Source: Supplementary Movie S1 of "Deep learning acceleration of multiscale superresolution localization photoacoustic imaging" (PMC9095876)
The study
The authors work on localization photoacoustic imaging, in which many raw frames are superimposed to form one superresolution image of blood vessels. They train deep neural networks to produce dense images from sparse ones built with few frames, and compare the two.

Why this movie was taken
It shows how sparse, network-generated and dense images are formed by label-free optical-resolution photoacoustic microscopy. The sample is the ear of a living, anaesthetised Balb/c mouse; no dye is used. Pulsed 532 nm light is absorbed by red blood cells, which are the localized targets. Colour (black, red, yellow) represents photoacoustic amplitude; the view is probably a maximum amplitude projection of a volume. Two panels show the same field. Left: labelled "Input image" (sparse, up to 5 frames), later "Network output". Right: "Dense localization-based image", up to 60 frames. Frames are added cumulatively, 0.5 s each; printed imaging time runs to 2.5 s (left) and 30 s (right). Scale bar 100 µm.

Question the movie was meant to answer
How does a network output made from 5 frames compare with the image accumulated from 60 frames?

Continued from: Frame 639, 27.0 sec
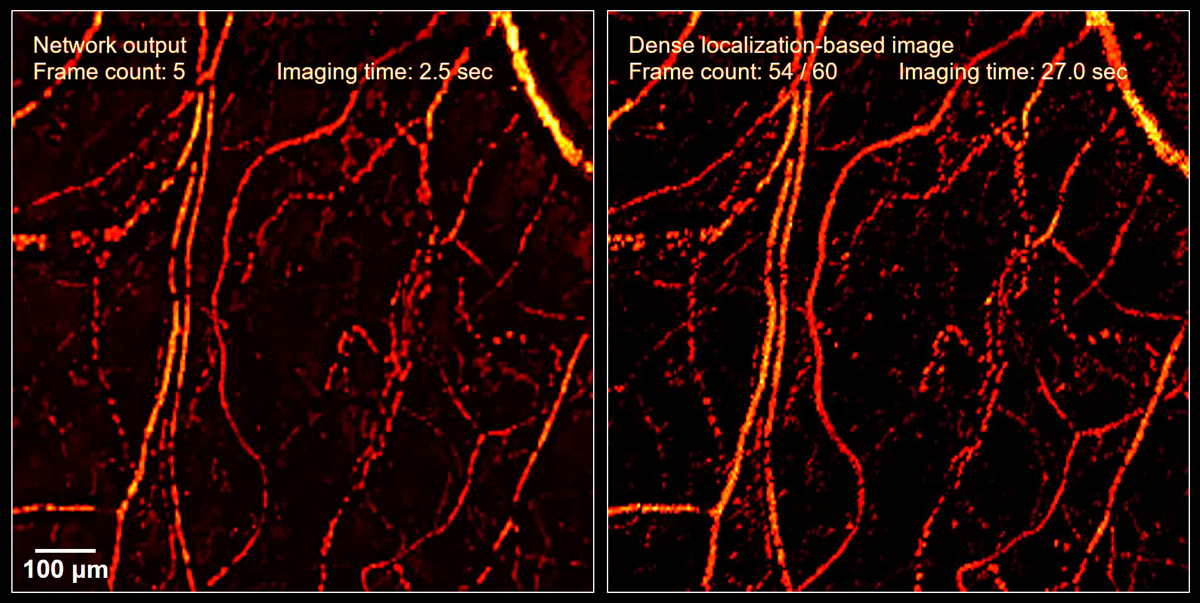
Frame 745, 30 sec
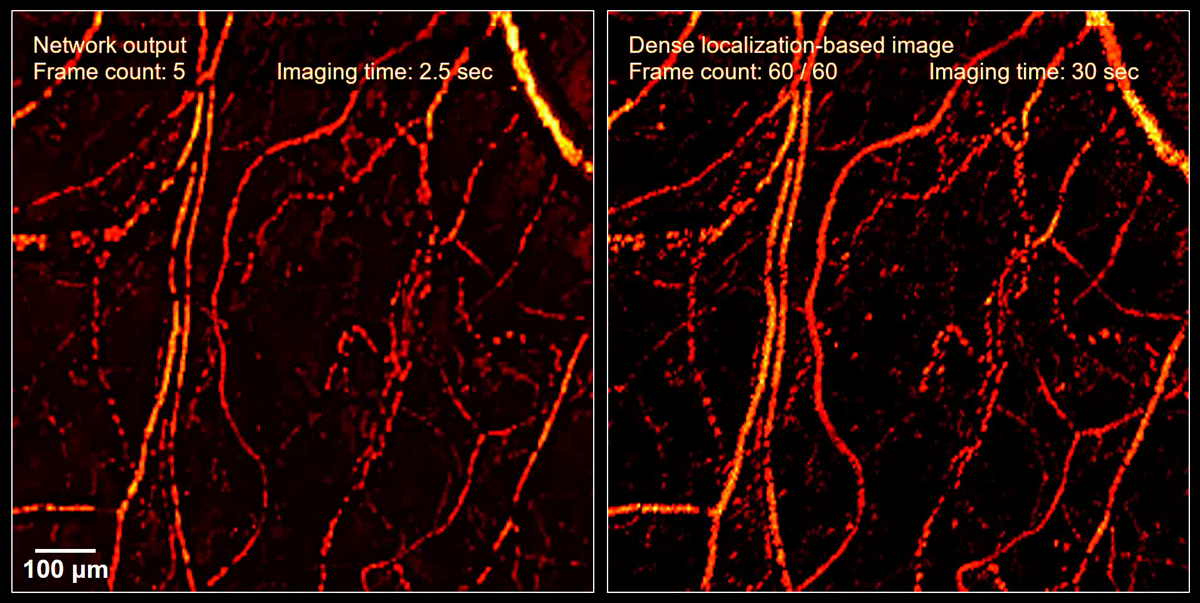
Red blood cells presumably kept circulating during the last six samplings, but they reveal no new vessel. New points again fall mostly on one side of the winding vessel and the pair, which look a little wider without changing course; a small shift of the tissue or its alignment is likelier than dilation. The hairpin's limbs stay beaded. The count then holds at 60, so the final stillness says nothing about flow.

The final comparison shows that 2.5 s of blood was enough for the network to recover the courses of most well-supplied vessels, the hairpin's arch and the small triangular connection. Thirty seconds of cells give better continuity in the winding vessel's lower bend, complete the oblique capillary and the link beyond its crossing, and keep the fine strands better separated. Cells support the thin limb of the network's small loop as a beaded trail, perhaps a short capillary link, while its upper side stays uncertain.

The shorter sampling could matter physiologically. In conscious mice, ear arterioles change diameter rhythmically at up to 0.25 cycles per second (PMC4188025). A 30 s accumulation would blend such changes; repeated 2.5 s maps might follow slower ones, but would be too coarse for a 4 s cycle, and under anaesthesia these rhythms were rarely seen. Neither image here measures flow speed or direction.

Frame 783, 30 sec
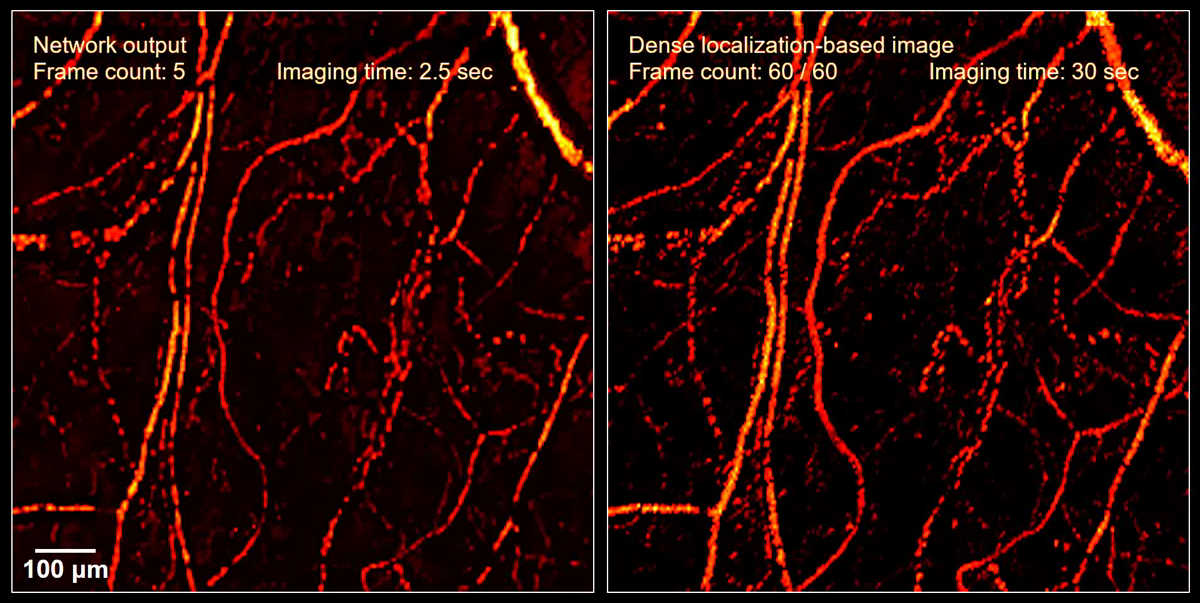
No new red blood cells have been sampled: the count stays at 60, the printed time at 30 s, and every vessel and bead keeps its place in both panels. The stillness is the finished maps held on screen, so it says nothing about whether blood flow was steady, slowed or stopped.

One caution applies to the final comparison. The two maps probably share blood, because the dense image includes the early samplings from which the network worked. Their agreement on the winding vessel and the pair is therefore not fully independent evidence of anatomy; new cells that later retraced those paths are the stronger support. The dense map is also only a reference, since capillaries with few cells or poor focus may be missing from both.

My suggestion that 2.5 s maps might follow arteriole diameter changes remains untested, because only one such map is shown, and anaesthesia can alter those rhythms.

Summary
The mouse ear's microvessels carry red blood cells whose haemoglobin absorbs the laser pulses and emits ultrasound, so the cells mark the lumens they travel through. At 0.5 s, one sampling shows beaded chains. By 1.0 s, new positions begin closing the gaps, mostly within a few micrometres of earlier ones. By 4.5 s, the long winding vessel and the paired vessels are nearly continuous, and a Y-shaped junction among smaller vessels near the side is largely linked, while the hairpin loop and fine strands stay beaded. Different numbers of detectable cells per sampling probably explain this contrast, though slow cells or focus could contribute.

From 6.0 s, the network infers continuous paths from 2.5 s of blood. Later cells mostly retrace known channels, but an oblique capillary below the corner vessel completes by about 19 s and a fine link beyond its crossing fills mainly after 23 s. In the last 7 s the main vessels widen mostly on one shared side, more like a small shift than dilation. The final stillness is a held image. Flow speed, direction and oxygenation were not measured.

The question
The movie answers this partly: clearly for the main vessels, less so for capillaries. The output, held unchanged from 6.0 s, gives nearly the same courses for the winding vessel, the pair and the Y-shaped junction as the dense image at 30 s, using one-twelfth of the samplings. At fine scale it matches that image somewhat better (correlation about 0.89) than the five-frame input does (0.85), though the twelve-frame dense image is closer still (0.92).

At 30 s, the dense image has a fuller lower bend, a complete oblique capillary and better-separated fine strands; the network smooths the corner vessel and leaves some breaks and a haze. Breaks it left in the pair were later filled by cells. It had already drawn the small triangular connection, and one limb of its small loop gained support, but the loop's upper side is uncertain. This is one field, and the reference probably includes the input frames.

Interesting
The hairpin's limbs gain some points until 19 s, then keep nearly the same gaps to 30 s. Absorbers fall on a regular grid of about 5 by 4 µm, so preferred positions contribute to beading, but the winding vessel filled on the same grid. Stationary or slow cells, or uneven focus, could explain the rest. I am unsure. Imaging labelled plasma and cells at high speed, after shifting the scan grid and focus, would separate these.

Two vessels run side by side, separate for much of their length. They could be an arteriole and venule, an arrangement in which heat or oxygen may be exchanged. My confidence is low to moderate, because 532 nm barely distinguishes oxygenation. A second wavelength, flow direction and smooth-muscle staining would test it.

More points appear between mapped vessels by 30 s, some in short rows. They could be cells in rarely perfused capillaries, a possible reserve, or accumulated false localizations. I am unsure. Repeated passages along the same row, a plasma dye, or warming the ear to raise flow, with a bloodless control for false detections, would help decide.

